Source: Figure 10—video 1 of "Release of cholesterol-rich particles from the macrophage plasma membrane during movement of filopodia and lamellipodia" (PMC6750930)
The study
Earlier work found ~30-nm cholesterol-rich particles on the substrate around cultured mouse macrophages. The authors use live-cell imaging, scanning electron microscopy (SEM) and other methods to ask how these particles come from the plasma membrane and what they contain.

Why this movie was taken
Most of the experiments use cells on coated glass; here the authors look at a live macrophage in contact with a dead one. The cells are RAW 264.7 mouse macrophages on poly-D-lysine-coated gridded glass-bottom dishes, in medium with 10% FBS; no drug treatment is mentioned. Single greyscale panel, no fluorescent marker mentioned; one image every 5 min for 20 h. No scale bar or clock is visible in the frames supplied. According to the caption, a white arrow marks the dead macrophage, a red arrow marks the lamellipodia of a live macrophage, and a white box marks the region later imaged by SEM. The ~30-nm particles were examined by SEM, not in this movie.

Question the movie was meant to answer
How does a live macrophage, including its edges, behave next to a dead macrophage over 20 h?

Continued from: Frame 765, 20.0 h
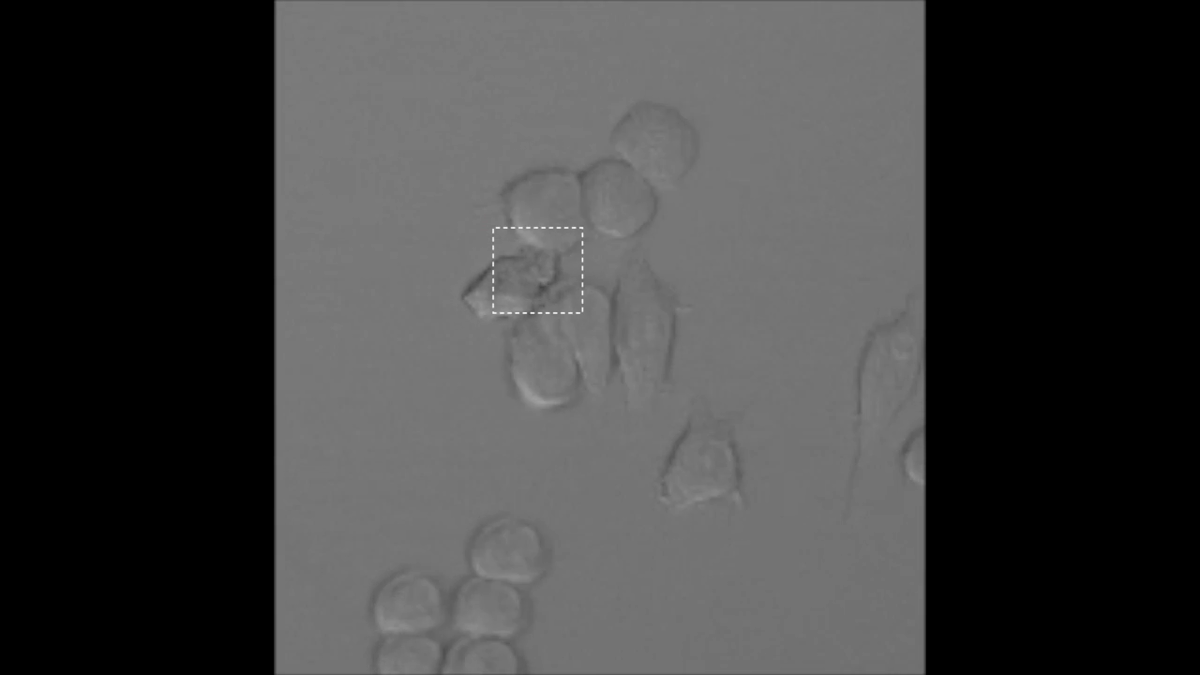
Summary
RAW 264.7 macrophages explore by pushing out thin, probably actin-driven margins, anchoring them weakly, then pulling them back, probably by actomyosin contraction. The drug movies from the same study, in peritoneal macrophages, fit this: cells in latrunculin A stay round without lamellipodia, and a cell in blebbistatin keeps a flat skirt around a body that stays in place. The live pair above the corpse repeated the cycle throughout: a thin corner at 1.9 h was gone by 2.0 h, a sheet was stretched and partly withdrawn at 7.4–8.6 h, and protrusions came and went at 9.4–11.0 h. The cells touched the corpse's knob and left it several times, notably at 6.4–8.0 h, 11.0 h (when margins lay on both shoulders of the knob), 14.0, 15.1, 15.6 and 18.6–19.1 h. Strands marked several withdrawals: a tether to the knob at 13.0 h, streaks at 14.5 and 15.5 h, and a filament whose tip stayed nearly fixed from 12.1 to 13.9 h. A live cell below stayed beside the corpse and lay over its lower corner late on. The corpse stayed in place to within a few percent of a cell diameter and kept its main folds, as expected without cytoskeletal activity. The marked cell ended rounded against it at 20.0 h. The population also proliferated, with five divisions: the spindle cell by 5.8 h, the field's-edge cell by 7.7 h, two cells in the lower cluster by 17.8 and 18.9 h, and the marked cell's partner by 19.8 h. Spindle-shaped cells repeatedly reversed polarity, while many neighbours stayed round.

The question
The live macrophage touches the dead one intermittently, advances and withdraws thin margins beside it, and does not visibly engulf it in 20 h. The movie answers the behavioural question clearly in outline but only partly in detail. Edge cycling is supported by the images at 1.9, 8.0–8.6, 9.7–11.0, 12.9–14.5 and 18.6–20.0 h; the corpse's persistence shows from 0.0 to 20.0 h. The file holds only 128 distinct images, about one every 9 min if it spans 20 h, so fast ruffles are missed; if the images are really 5 min apart, it covers about 10.6 h and every duration here is about half as long. The two live cells exchange positions, so some protrusions cannot be assigned. Nibbling of small pieces, including where the lower neighbour overlaps the corpse, cannot be excluded. The movie cannot show whether membrane or ~30-nm particles were left; SEM of the boxed contact zone must test that.

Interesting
1. The corpse was not engulfed despite repeated contact and one brief straddling of its knob. It may lack accessible "eat-me" signals, adhere too firmly, or be too large for these cells. I am confident about the absence of visible engulfment, not its cause. Annexin V staining, fresh versus aged corpses, and detached corpses would separate these possibilities.

2. The first spindle cell divided roughly across her long axis, yet the daughters respread along it by 6.8 h, and one resumed a spindle shape. Strands persisted on that axis while she was round, so retraction fibres probably preserved it, as in other cells (PMC7614879); a heritable shape state is the alternative. This is one division, so confidence is moderate at best. Membrane-labelled movies of many divisions, with laser cutting of the fibres, would test it.

3. A filament held its tip nearly still for almost 2 h while the cell backed away, then seemed to separate and vanish; shorter strands at 14.5 and 15.5 h faded sooner. They behave like substrate-anchored retraction fibres that are reabsorbed, broken or left as remnants too small to see. The anchoring is fairly certain; their fate is unknown. Fast total internal reflection imaging of membrane and actin, followed by SEM of the same spot, could distinguish these.

